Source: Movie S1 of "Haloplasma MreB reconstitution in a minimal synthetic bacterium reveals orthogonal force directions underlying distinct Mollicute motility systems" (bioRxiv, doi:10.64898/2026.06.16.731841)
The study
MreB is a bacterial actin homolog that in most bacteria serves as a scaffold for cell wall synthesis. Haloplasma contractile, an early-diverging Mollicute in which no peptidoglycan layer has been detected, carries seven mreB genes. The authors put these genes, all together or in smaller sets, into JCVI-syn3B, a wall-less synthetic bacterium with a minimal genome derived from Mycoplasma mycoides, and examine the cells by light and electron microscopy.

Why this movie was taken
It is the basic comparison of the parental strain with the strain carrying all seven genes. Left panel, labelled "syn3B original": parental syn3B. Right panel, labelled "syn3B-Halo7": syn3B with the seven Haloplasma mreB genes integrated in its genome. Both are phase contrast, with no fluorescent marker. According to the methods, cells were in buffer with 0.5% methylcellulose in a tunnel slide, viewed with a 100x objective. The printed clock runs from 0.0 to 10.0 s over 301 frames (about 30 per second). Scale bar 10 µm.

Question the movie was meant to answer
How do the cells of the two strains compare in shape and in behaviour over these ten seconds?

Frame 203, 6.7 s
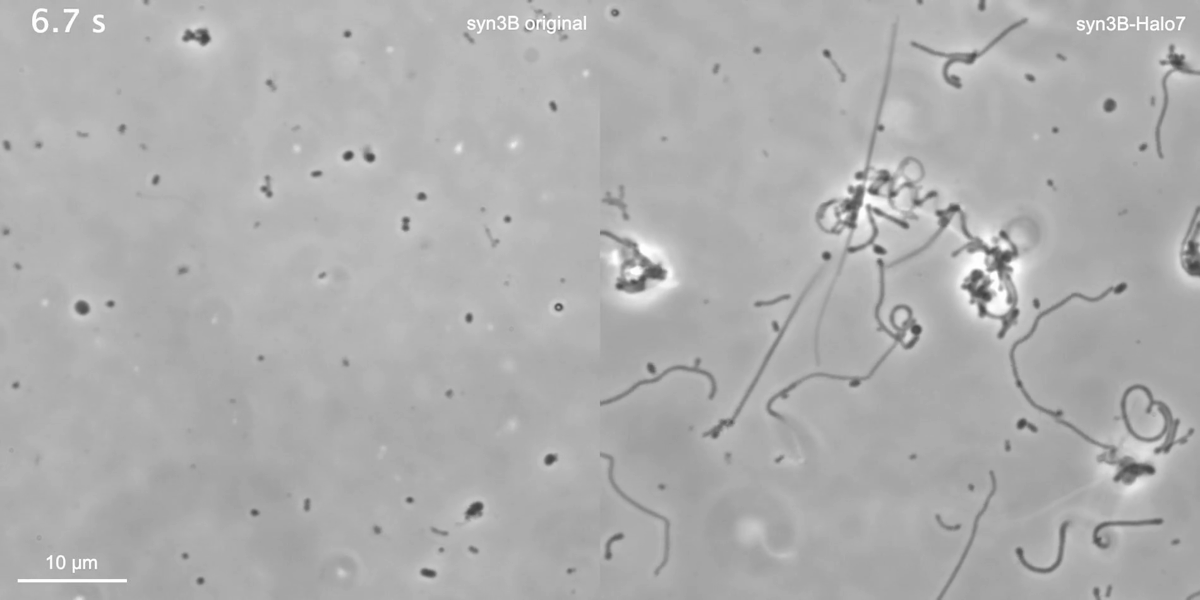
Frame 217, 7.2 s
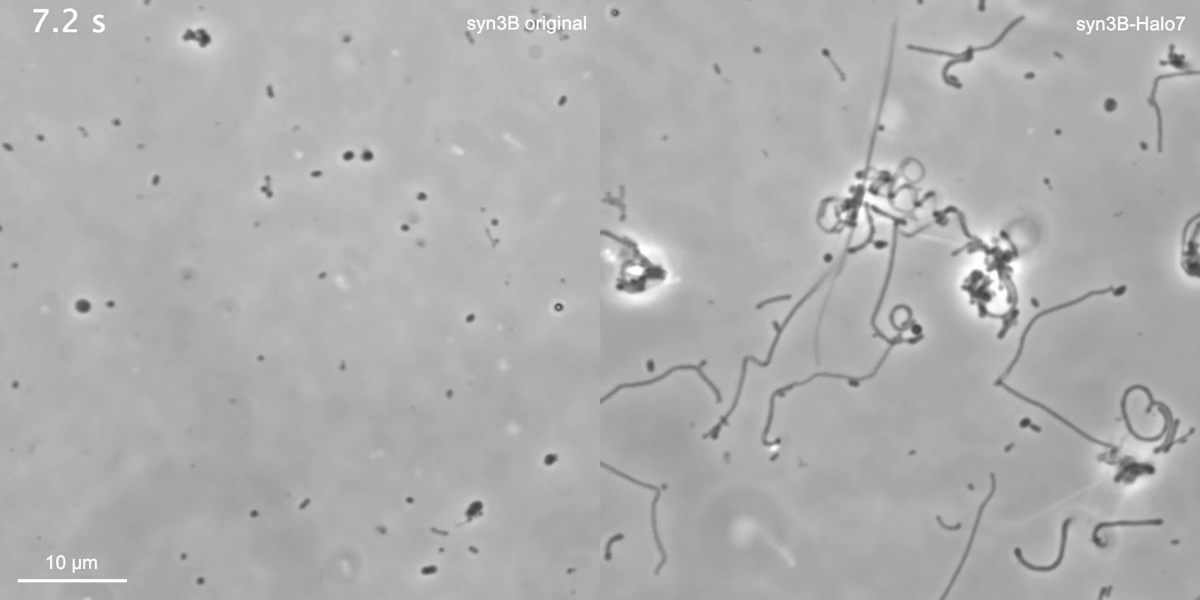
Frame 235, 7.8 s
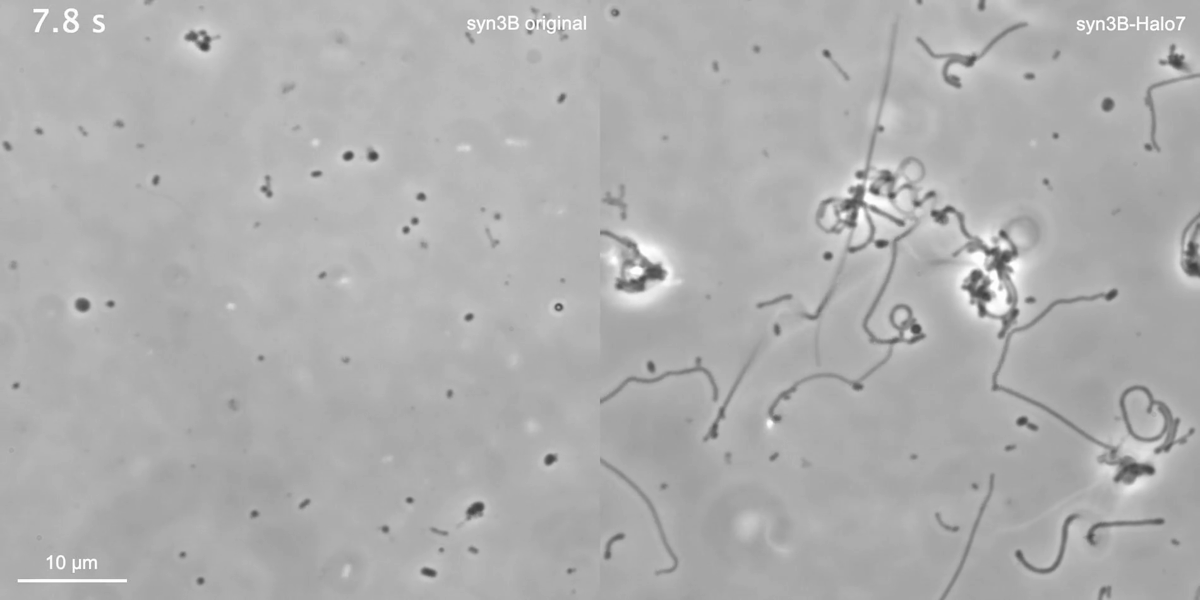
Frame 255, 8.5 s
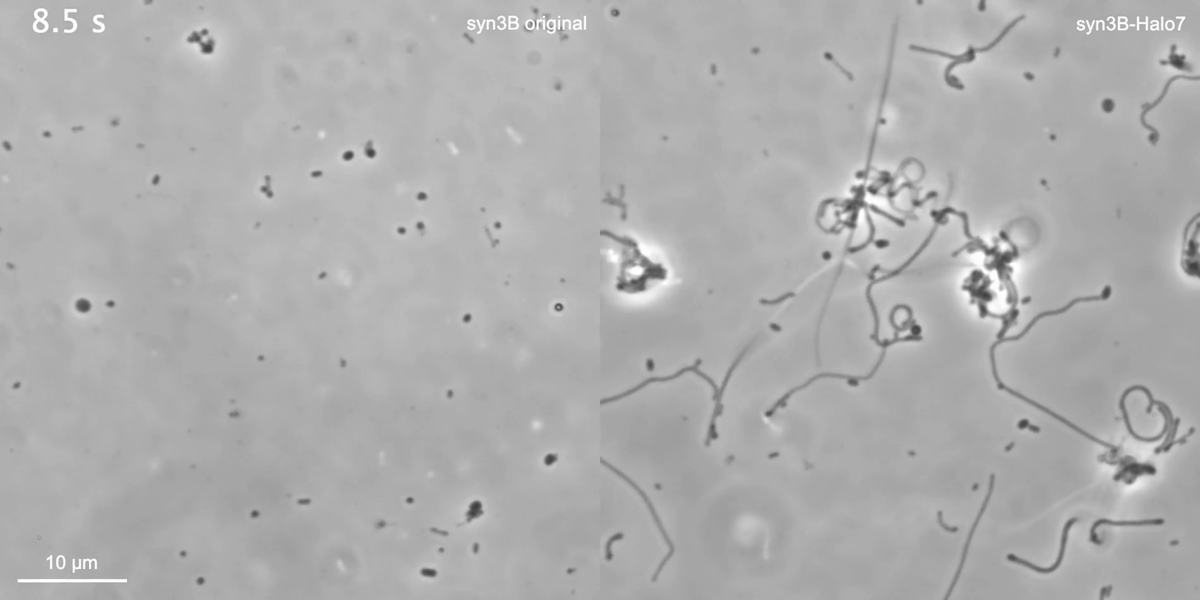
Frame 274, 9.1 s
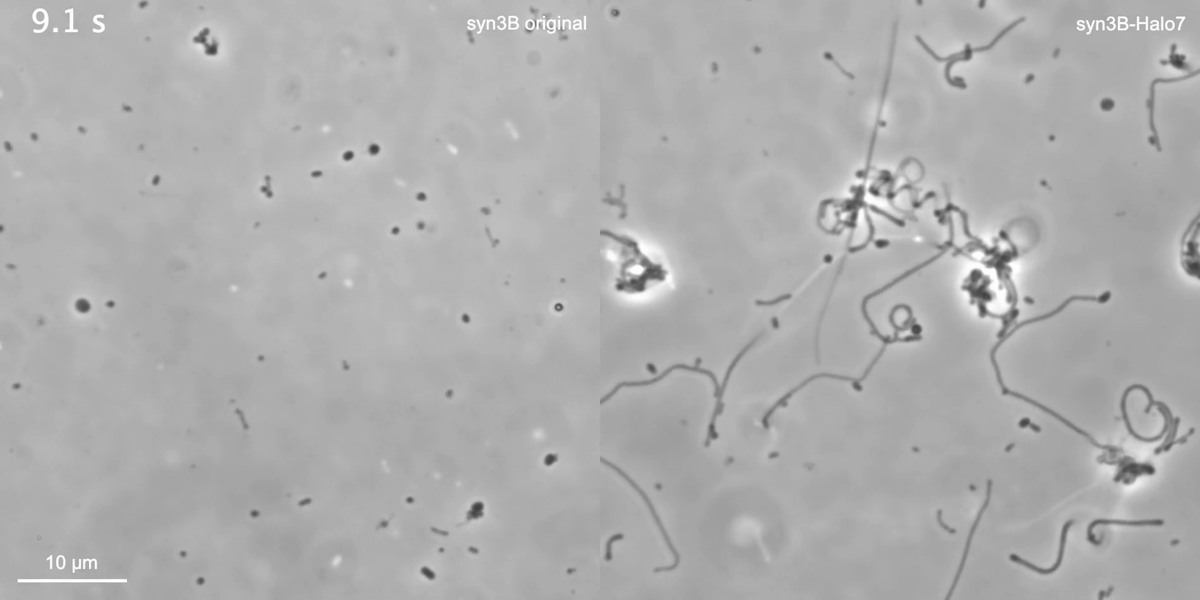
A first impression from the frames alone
The wave may be a pair of kinks held about 3 µm apart over most of the body. Seen: an in-focus hook is followed by a second bend, which appears first as a corner, then as the crest of an out-of-focus arc, then as a bright spot. By eye on the contact sheets the two stay roughly 3-3.5 µm apart from about 7.4 to 9.1 s while the leading kink travels about 17 µm at close to 10 µm/s. At this speed the second kink follows by about 0.3 s. Established: Spiroplasma kinks come in pairs about 0.26 s apart (PMC6244147). Inference: a short segment in a second body state, such as opposite twist, may be travelling as a unit. The notes follow only the leading kink for most of this run. In the earlier wave of 0.0-0.8 s the projected spacing seems to widen, so fixed spacing is not a general rule.

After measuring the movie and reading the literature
Two bends travel together down one filament
In one of four waves measured, a front and a back bend on a long bacterial filament opened from a single tight knot and then travelled about 17 µm together roughly 3 µm apart; in the other three waves the spacing changed two- to five-fold, so a fixed spacing is not a general property.

Near-constant spacing between two travelling bends was found in 1 of 4 measured Halo7 waves, and three waves speak against it as a rule. In the same filament at 0-0.8 s the spacing widens from 3.0 to 6.7 µm. At 3.5-4.8 s it ranges from 1.6 to 6.5 µm, as the back bend returns to the knot and the front one stays. On another filament, in Movie S4, it grows from 1.1 to 5.3 µm.

In the wave the first reader picked, the observation holds. It begins as one dark knot near the lower end (frame 207, 6.9 s), which opens into a Z with a front and a back bend, 0.4 µm apart at first and 3.3 µm by 7.5 s. From 7.4 to 9.1 s the projected spacing is 3.01 ± 0.30 µm in one marking pass and 2.96 ± 0.30 µm in a second pass on alternate frames. Both bends move at about 11 µm/s and cover about 17.5 µm. These are one observer's marks: an automatic trace meant to check them failed over most of the run (SD 0.97 µm), and the bends are obscured in a few frames.

The back bend belongs to the same body. The filament is continuous through both bends while in focus. The back bend moves from 9.4 to 26.0 µm from the knotted end, and its contrast turns from dark to bright while the front bend stays dark. It therefore changes focal level, and 3 µm is a projected length.

The cause is untested. My preferred reading, for this wave only, is one travelling loop that has opened, with its two shoulders as the two bends. An origin from one knot was seen in 2 of 4 waves. The source paper describes curve and loop displacement, draws a Z-shaped segment and a travelling loop (Fig. 6A), and models a propagating preferred curvature. A small closed loop at the front bend in frames 248-266 does not fit neatly. Opposite twist cannot be seen in phase contrast.

Spacing over speed gives 0.27 s, close to the 0.26 s of Spiroplasma kink pairs (PMC6244147), but a direct chord lag was 0.10-0.25 s. This is a resemblance in one wave, not a shared mechanism. What is new is one measured example. Tracing many waves in three dimensions would show whether the segment has a preferred contour length.

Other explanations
(1) Two separately launched state boundaries moving at one speed, as in Spiroplasma kink pairs: about 17%. For: matched speeds, spacing/speed 0.27 s. Against: the bends open from one knot; no visible helix; in 2 comparison waves the trailing bend returns to the knot (3.5-4.8 s) or lags (S4). Overlaps with the best explanation, since any bounded segment has two edges. Untested: handedness.
(2) One active bend trailed by passive slack, spacing similar by chance or by tension: about 16%. For: S4 trailing bend moves 1.6 µm while the leading knot moves 4.5 µm; spacing varies in 3 of 4 waves. Against: in this wave both keep 11 µm/s over 17 µm. Untested: tension.
(3) A different body or defocus artefact: about 2%. The body is continuous through both bends at frames 215-227 and the trailing bend travels.

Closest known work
Nearest opened: PMC6244147. Spiroplasma kinks come in pairs 0.26 s apart, at 10.3 µm/s in earlier work and 12±2 µm/s in its own. Same: paired travelling deformations and speed range. Differs: helical cells whose two kinks switch and restore handedness; here a tethered filament with no handedness readout and unstable spacing in 3 of 4 waves. What is left as new: one measured case of a bend pair opening to about 3 µm and running 17 µm on a Haloplasma-MreB filament.
PMC9663586 (opened): kinks 12.0±2 (S. citri) and 10.8±2 µm/s (Mcap-mreB1-5-fib); no pair spacing in the passages read.
PMC9710875 (opened): Spiroplasma proteins in syn3B, helix movement 8.2±3.7 µm/s; no pair spacing in the passages read.
PMC8432965 (opened): review; kink travel and reversal.
PMC7099143: not in the open collection. Wada and Netz 2007 and Shaevitz 2005: cited by the source, not read. PMC13310574 and PMC13310577: search results only.

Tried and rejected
Automatic polyline tracing: failed, SD 0.97 µm. Lag by chord projection: 0.10-0.25 s, against a constant 0.27 s but unreliable because the body swings. Drift, duplicated frames and fixed defocus: checked and rejected. Fixed spacing as a rule: rejected, 3 of 4 measured waves vary. Not testable here: opposite twist, depth, contour position. Comparison waves were each marked once by eye, without a repeat.

